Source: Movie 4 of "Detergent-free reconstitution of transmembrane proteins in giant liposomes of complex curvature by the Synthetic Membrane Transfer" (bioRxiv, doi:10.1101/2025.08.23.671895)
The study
The authors test a way to put transmembrane proteins into giant unilamellar vesicles (GUVs, cell-free artificial liposomes). Protein held in styrene-maleic acid polymer particles is included in the inner solution while the GUVs form by inverted emulsion. This can be combined with DNA "nanostars" and hyperosmotic conditions to deform the GUVs.

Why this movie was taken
It belongs to the experiments on Mic10, a hairpin protein of the mitochondrial MICOS complex (purified Drosophila Mic10b fused to split GFP), in GUVs of different shapes. It shows a GUV with membrane nanotubes emanating from it. Merged two-colour confocal time lapse, single panel: magenta is lipid fluorescence (DOPE-Rhodamine in the GUV membrane); green is GFP on Mic10. Recorded at 1 frame per second; images are repeated in the file, and it opens with a text card that is not data. No clock or scale bar is visible in the frames supplied. The Mic10 concentration for this movie is not stated.

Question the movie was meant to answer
How is the Mic10 signal distributed relative to the membrane, and does that distribution change over time?

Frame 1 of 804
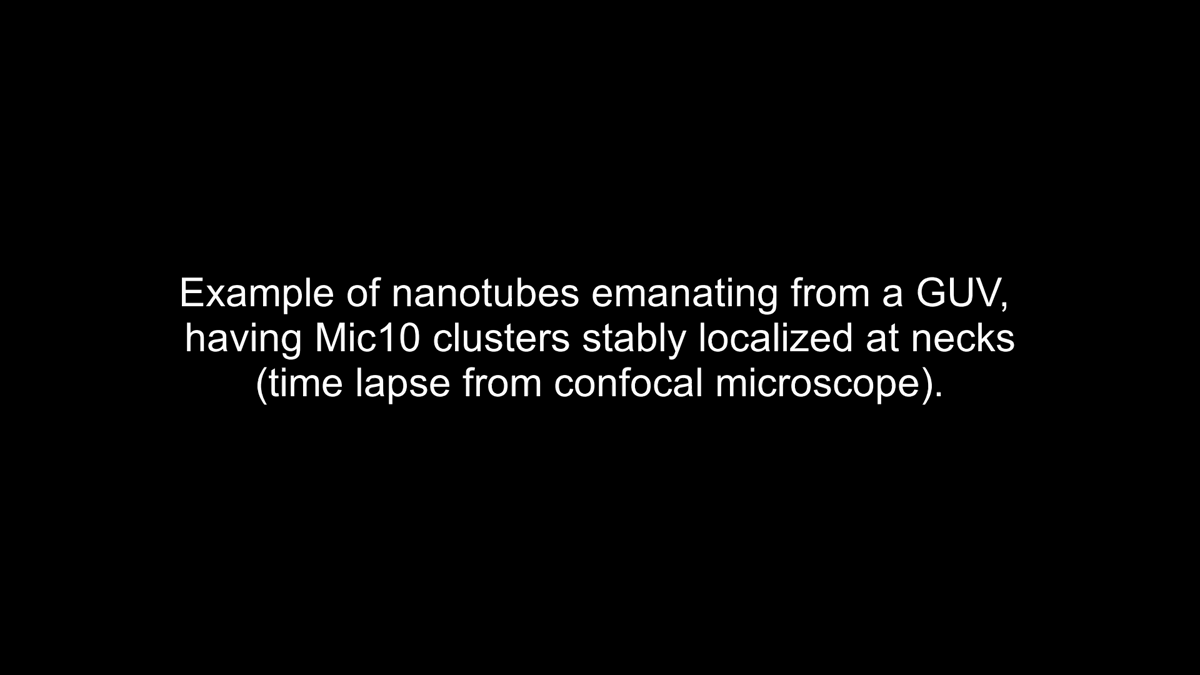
The system is a cell-free membrane: a GUV whose single bilayer carries DOPE-Rhodamine and the small protein Mic10, tagged with GFP. In mitochondria, Mic10 is a core MICOS subunit at crista junctions, the narrow necks where cristae join the inner boundary membrane. Its two transmembrane segments form a hairpin thought to be wedge-like, and other work shows that it oligomerises through glycine-rich motifs and can bend membranes. A nanotube leaving a GUV offers a comparable geometry: the tube is strongly curved across its width, while its neck is saddle-shaped, curving in opposite directions as it flares into the nearly flat vesicle wall.

With no other MICOS subunits or cell machinery supplied, the experiment asks whether Mic10 spreads with the lipid, fills the tubes or gathers at necks, and whether it stays there. Curvature preference, self-assembly, or trapping of clusters too large to enter a tube could each produce neck enrichment, so position alone would not show that Mic10 made the neck.

No membrane or protein is visible yet; this frame is only a title card. It states the authors' conclusion, Mic10 clusters stably localised at necks, which the coming frames must support, so the GUV's starting state remains unknown.

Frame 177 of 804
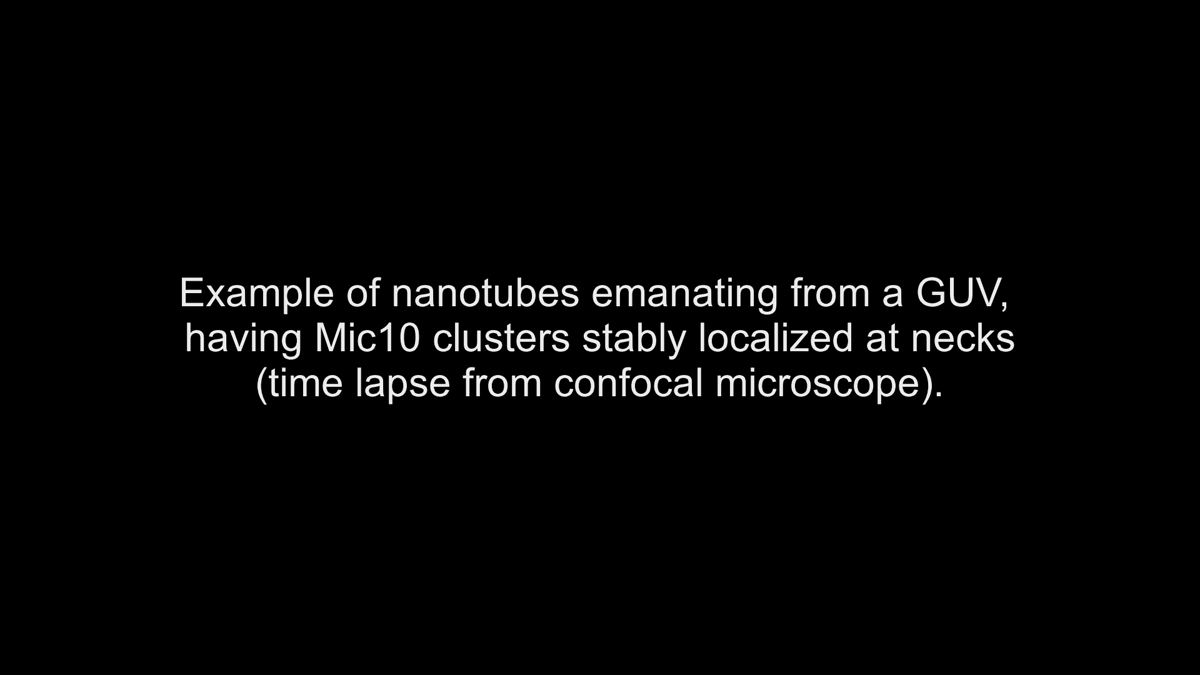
The GUV and its Mic10 are still out of view: the title card fills this whole interval and only begins to fade, so nothing here reports on the membrane or the protein. The 176 file frames that have passed are not observation time either, so they cannot count toward how long any Mic10 cluster stays at a neck; that clock starts with the first fluorescence image.

When the GUV appears, its tubes and any clusters will probably already exist, since the protein was supplied while the vesicle formed. The recording could then test whether clusters persist and keep their place, but not how they got there. The most telling observation would be a cluster that stays with its neck while the tube sways or the neck shifts along the vesicle, because an untethered cluster in a fluid bilayer should wander off by diffusion.

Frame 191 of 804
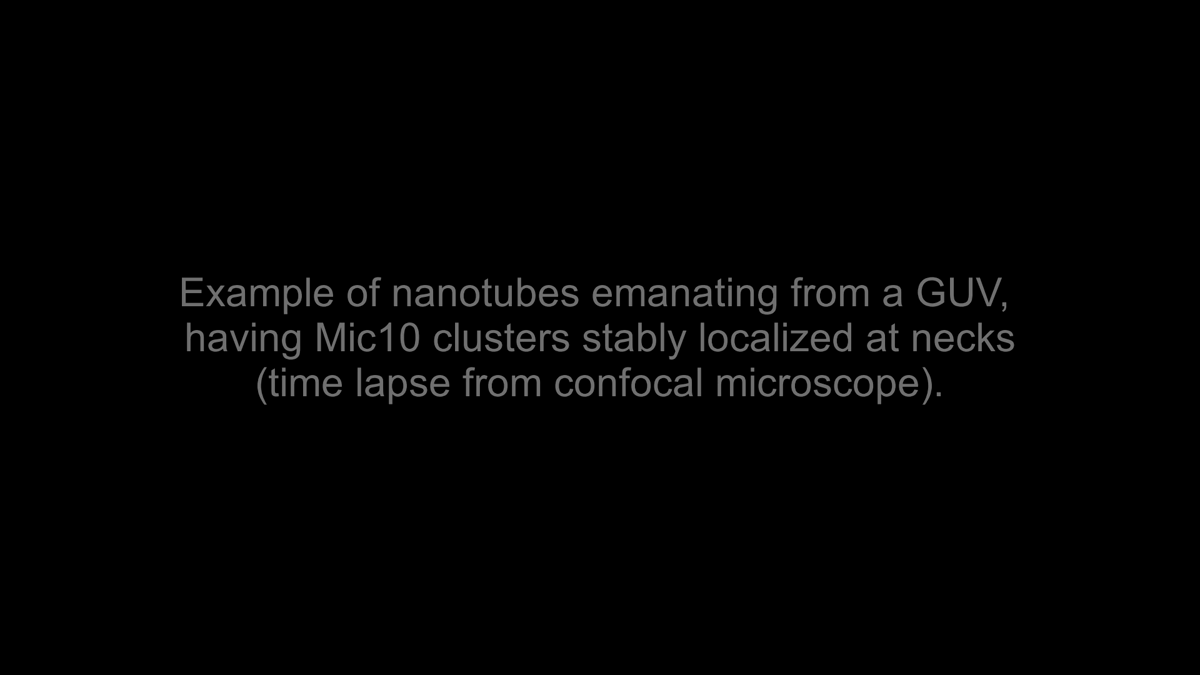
The GUV, its nanotubes and Mic10 remain out of view: only the title card's fading occupies this interval, so there is still no evidence about the membrane or the protein, and the observation clock has not started.

When fluorescence appears, the first reading should be GFP relative to DOPE-Rhodamine, not GFP alone. A neck packs extra bilayer into a spot smaller than the microscope can resolve, so even evenly spread Mic10 would look brighter there, but the lipid would brighten with it. A GFP spot without a matching lipid rise would point to Mic10 concentrating by clustering or by preferring that geometry.

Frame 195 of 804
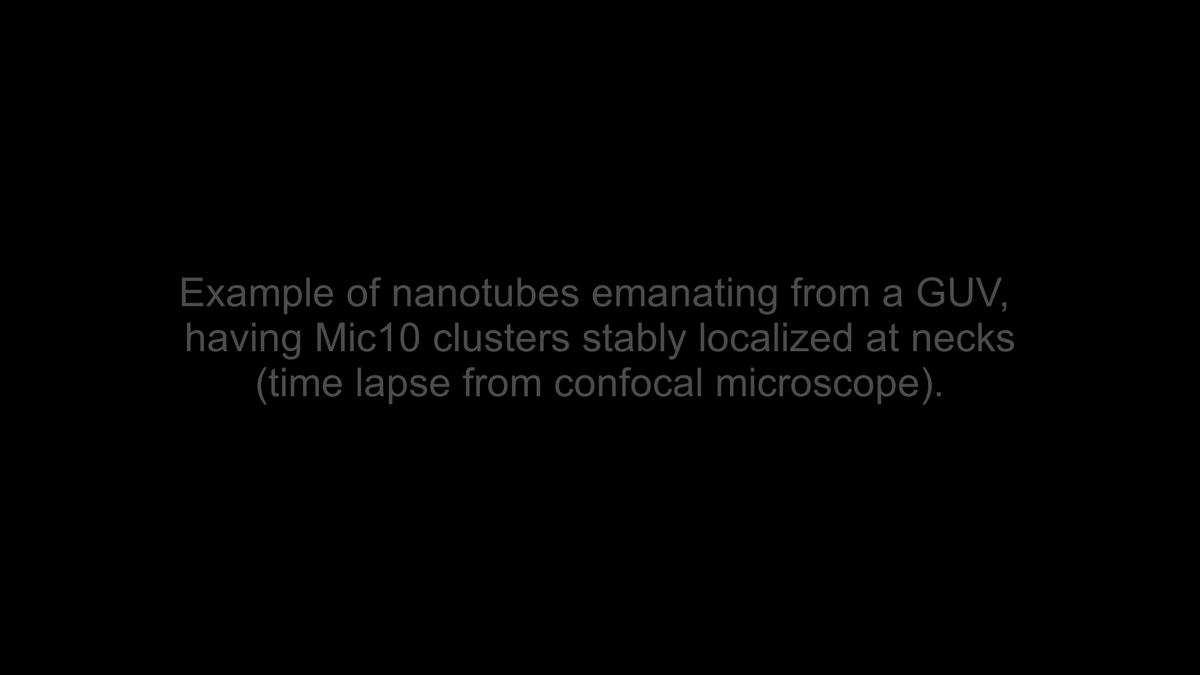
The GUV, its nanotubes and Mic10 are still not in view. Only the title card fades further, so this interval says nothing about where the protein sits or whether it moves.

One limit on the coming evidence is worth setting now: a Mic10 cluster that keeps its place need not be made of the same molecules throughout. Single membrane proteins in a fluid bilayer typically diffuse around a micrometre or more within a second, so Mic10 could join and leave a neck between successive images while the GFP spot looks constant. A steady spot would therefore fit either a locked oligomer or a site that molecules keep exchanging through. Telling these apart would take photobleaching of the spot and watching for recovery, which the background does not describe for this movie.

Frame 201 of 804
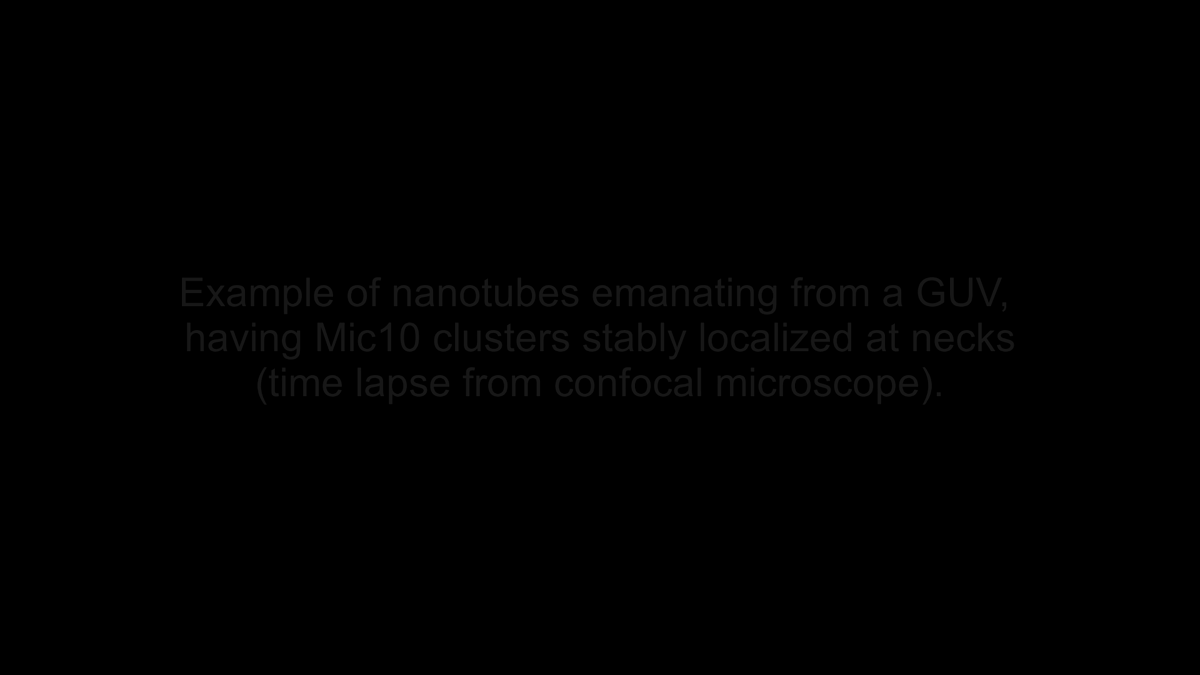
The GUV, its nanotubes and Mic10 are still not visible. The title card is almost gone, and even with the frame strongly brightened no DOPE-Rhodamine or GFP signal shows beneath it, so the membrane's starting shape and the protein's starting distribution remain unknown.

One further point matters for reading the tubes once they appear. A tube pointing out of the GUV and one pointing into its lumen curve the bilayer in opposite senses, so a wedge-shaped hairpin such as Mic10 could favour one and avoid the other, depending on which way round it inserted. The necks of both are saddle-shaped, but they too differ in which leaflet faces the tube's interior. The background describes tubes emanating from the GUV but does not give Mic10's orientation, so neck localisation here could not by itself reveal which curvature the protein prefers.

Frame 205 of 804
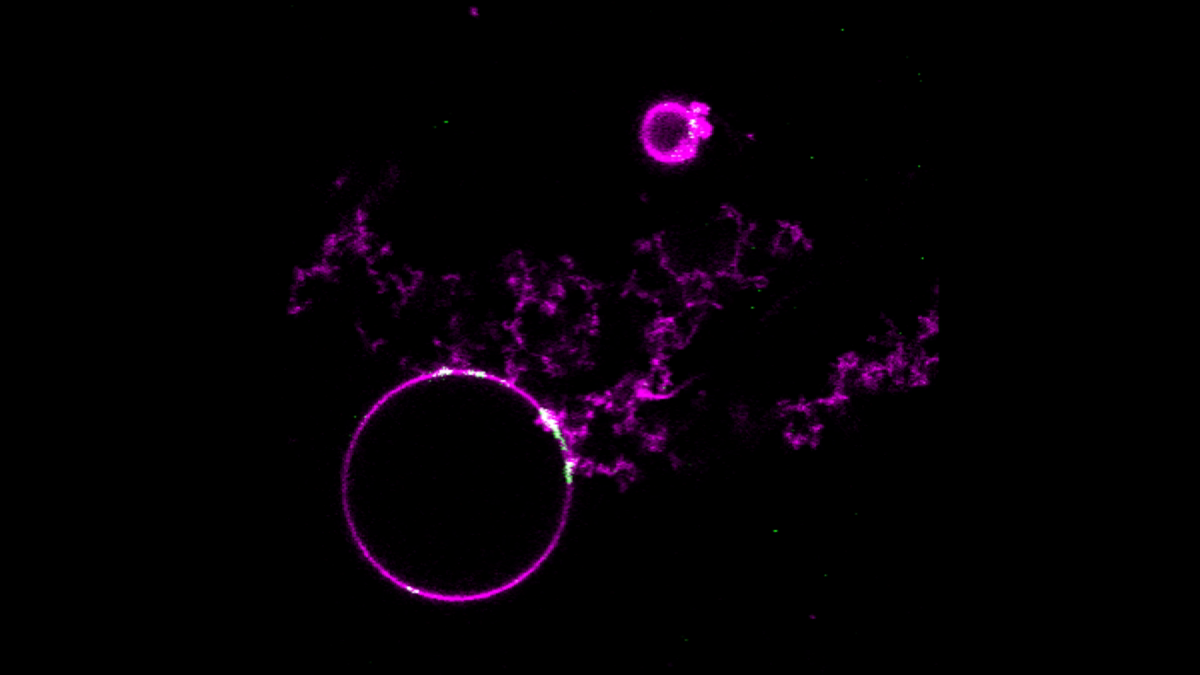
The GUV has Mic10 clustered on the part of its wall where nanotubes leave, rather than spread with the lipid. DOPE-Rhodamine outlines a smooth, round vesicle whose tangled tubes all extend outward from one side. GFP patches lie on that side, several at or beside tube bases. Along part of the wall between tube bases GFP outweighs lipid, so extra bilayer alone cannot explain that signal.

The tubes show lipid but almost no GFP, as does most of the bare wall, so narrow cylindrical curvature alone does not seem to gather Mic10, although sparse protein could go undetected. Some patches run along nearly flat wall, and one small spot on the opposite side has no tube in this plane. Oligomerisation therefore probably contributes, perhaps with necks anchoring the clusters or unresolved necks beneath them.

The roundness suggests that excess membrane, probably from osmotic shrinkage, is stored in the tubes. This first image cannot yet show persistence.

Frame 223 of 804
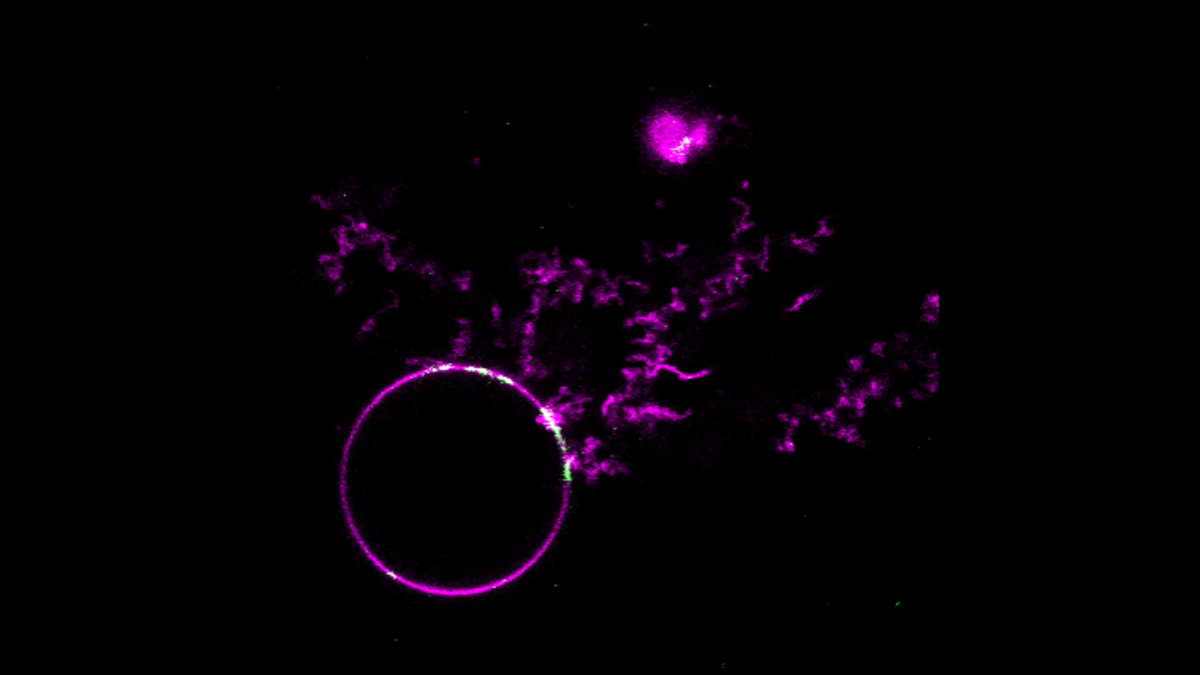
Mic10 stays gathered on the tube-bearing side of the GUV while the tubes writhe. Over 3 s, loops and branches rearrange, yet the GFP patches keep their order along the wall and the two at tube bases keep their spacing; only the patch nearer the vesicle's top lengthens, toward the upper tube base. This first evidence of persistence fits clusters too large to diffuse freely or held by the necks.

The small spot on the wall opposite the tubes behaves differently: it fades, then GFP reappears about 9° farther along the wall, while the tube bases turn by only 1–2°. One mobile cluster or different clusters crossing the focal plane could explain this; either way, it looks less fixed than the neck-side patches.

The tubes remain nearly GFP-free. Their slack, wandering shapes suggest thermal motion rather than a pulling force, so membrane asymmetry may be stabilising them. A smaller vesicle nearby also has GFP beside its lipid-rich buds; its ring fills in, probably because the focal plane now grazes its cap.

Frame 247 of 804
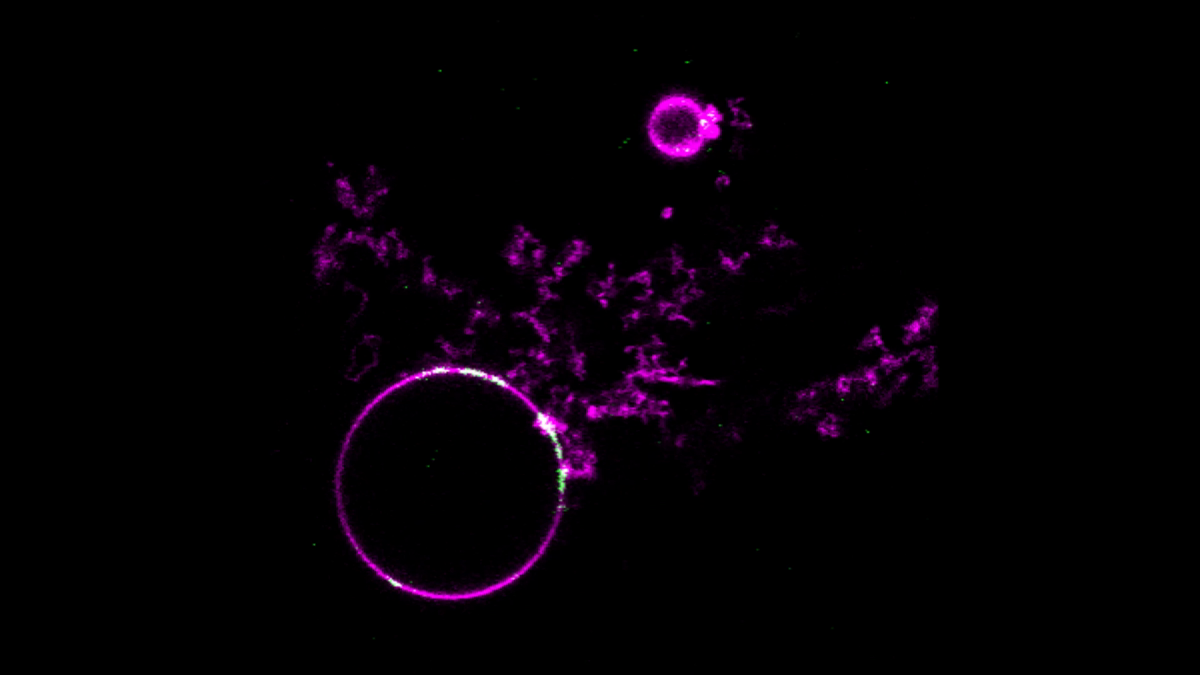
Mic10 holds its arrangement on the GUV while the tubes keep reshaping: over these 4 s the GFP patches keep their order and spacing along the tube-bearing wall, even as tube segments beside them bend, straighten or leave the focal plane. Thermal bending of thin, slack bilayer tubes would explain that motion. The wall patches ignoring it suggests they are large or anchored assemblies.

The spot on the wall opposite the tubes dims and then brightens at nearly the same site. Dipping in and out of focus is enough to explain this, but so short a stretch does not rule out the mobility I suggested earlier.

The smaller vesicle now gives a second test. Its ring opens as the focal plane approaches its equator, and GFP that lay as a band near its buds is now seen mainly where buds meet the vesicle. That fits neck localisation, although the junction is too crowded to resolve single necks. Tubes still show almost no GFP.

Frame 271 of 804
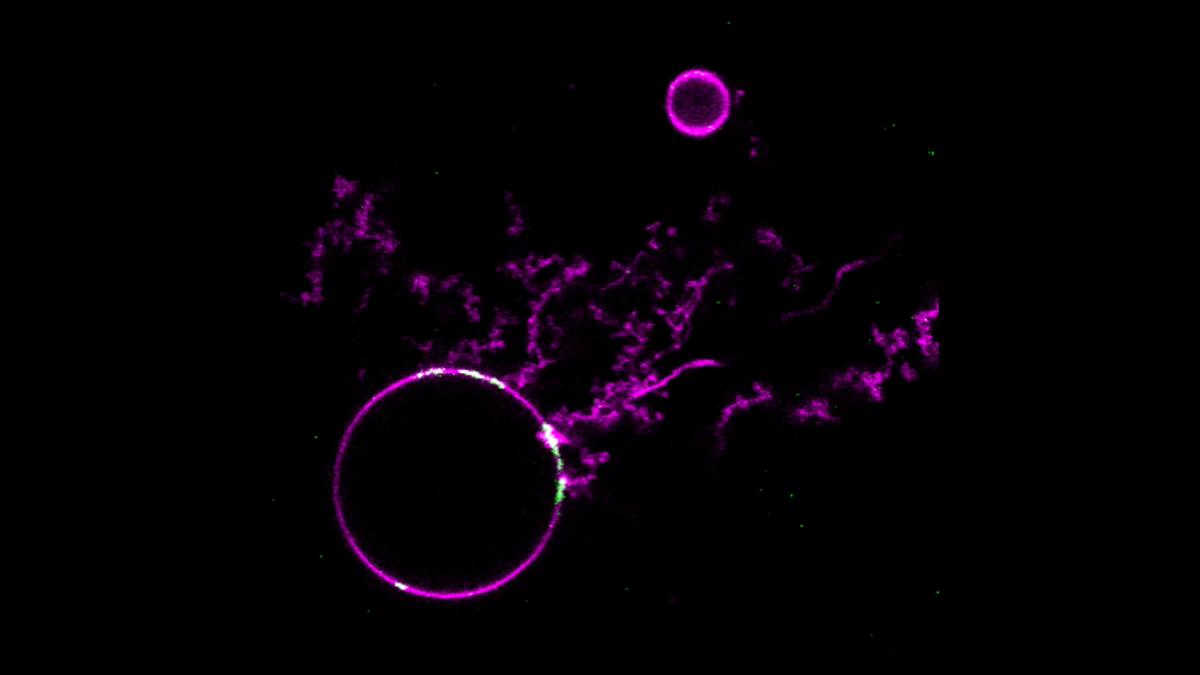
Mic10 at the tube bases moves with them: both necks slide about 6–7° around the GUV in 4 s, and the GFP cluster at each goes along, keeping the spacing between the two. The streak higher on the wall shifts only 1–2°, so the stretch of wall between it and the upper cluster widens. The spot opposite vanishes and returns about 5° away, in the other rotational sense. This is the test I set at the start, clusters staying with moving necks, and simple rotation of the whole vesicle does not explain it, although a tilt of the vesicle could contribute. Attachment of the clusters to the necks is therefore the better reading.

One tube behaves differently from its kinked neighbours: smooth and lipid-bright, it swings and arches as a single piece. Because a bilayer tube's resistance to thermal bending rises with its radius, it is probably wider, though a bundle of tubes could look similar. It too shows almost no GFP, so Mic10's scarcity in tubes may not be limited to the thinnest ones.

The smaller vesicle's buds leave view along with their GFP, as drift or rotation out of the plane would cause, so for now it offers no test of neck retention.

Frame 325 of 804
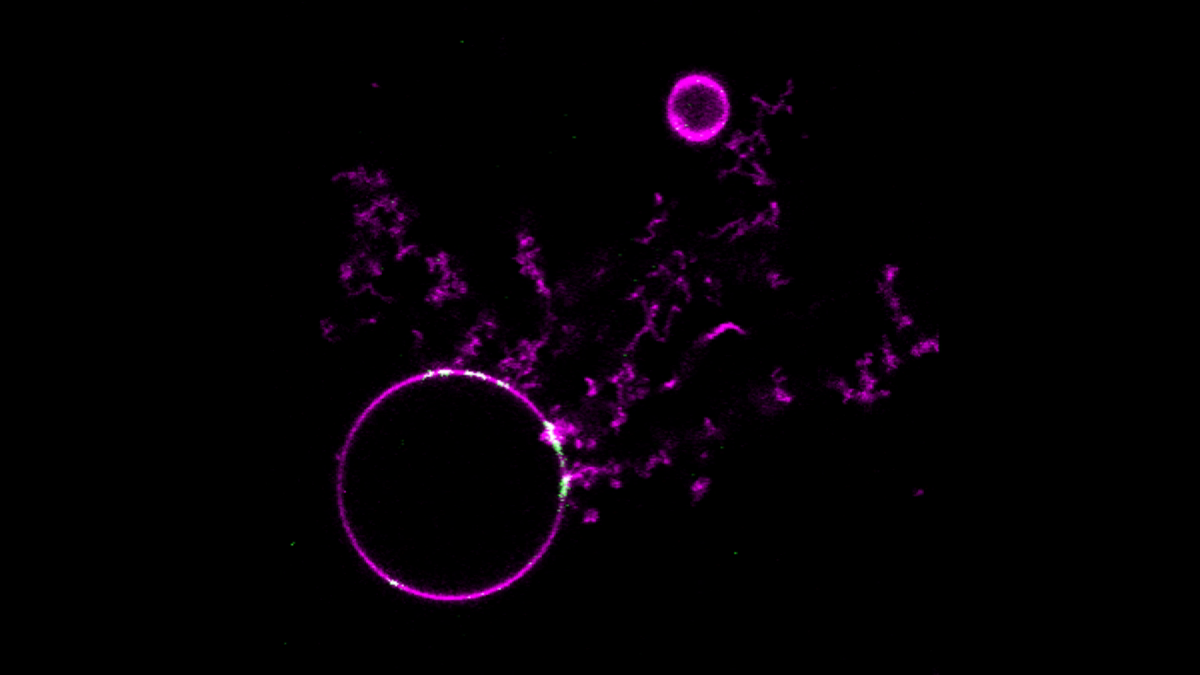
Mic10 stays clustered on the tube-bearing wall while the tubes around it keep refolding. The lower patch now shows the clearest link to a neck: a lipid tube runs outward from it, and GFP is concentrated where the tube joins the GUV. GFP briefly spreads farther along the wall below this site, then draws back. The patch edge may therefore be fluid, with protein joining and leaving a steadier core, although a patch tilting through the focal plane would look similar.

The spot on the opposite wall now remains visible throughout, near its earlier site and still without a tube in view. Mic10 clusters may therefore persist without a neck, unless one is hidden out of plane.

The smooth tube straightens, kinks and arches, its visible length changing as parts leave focus, and it remains almost GFP-free. More tubes enter view beside the smaller vesicle, but without a resolved junction they neither support nor weaken neck localisation.

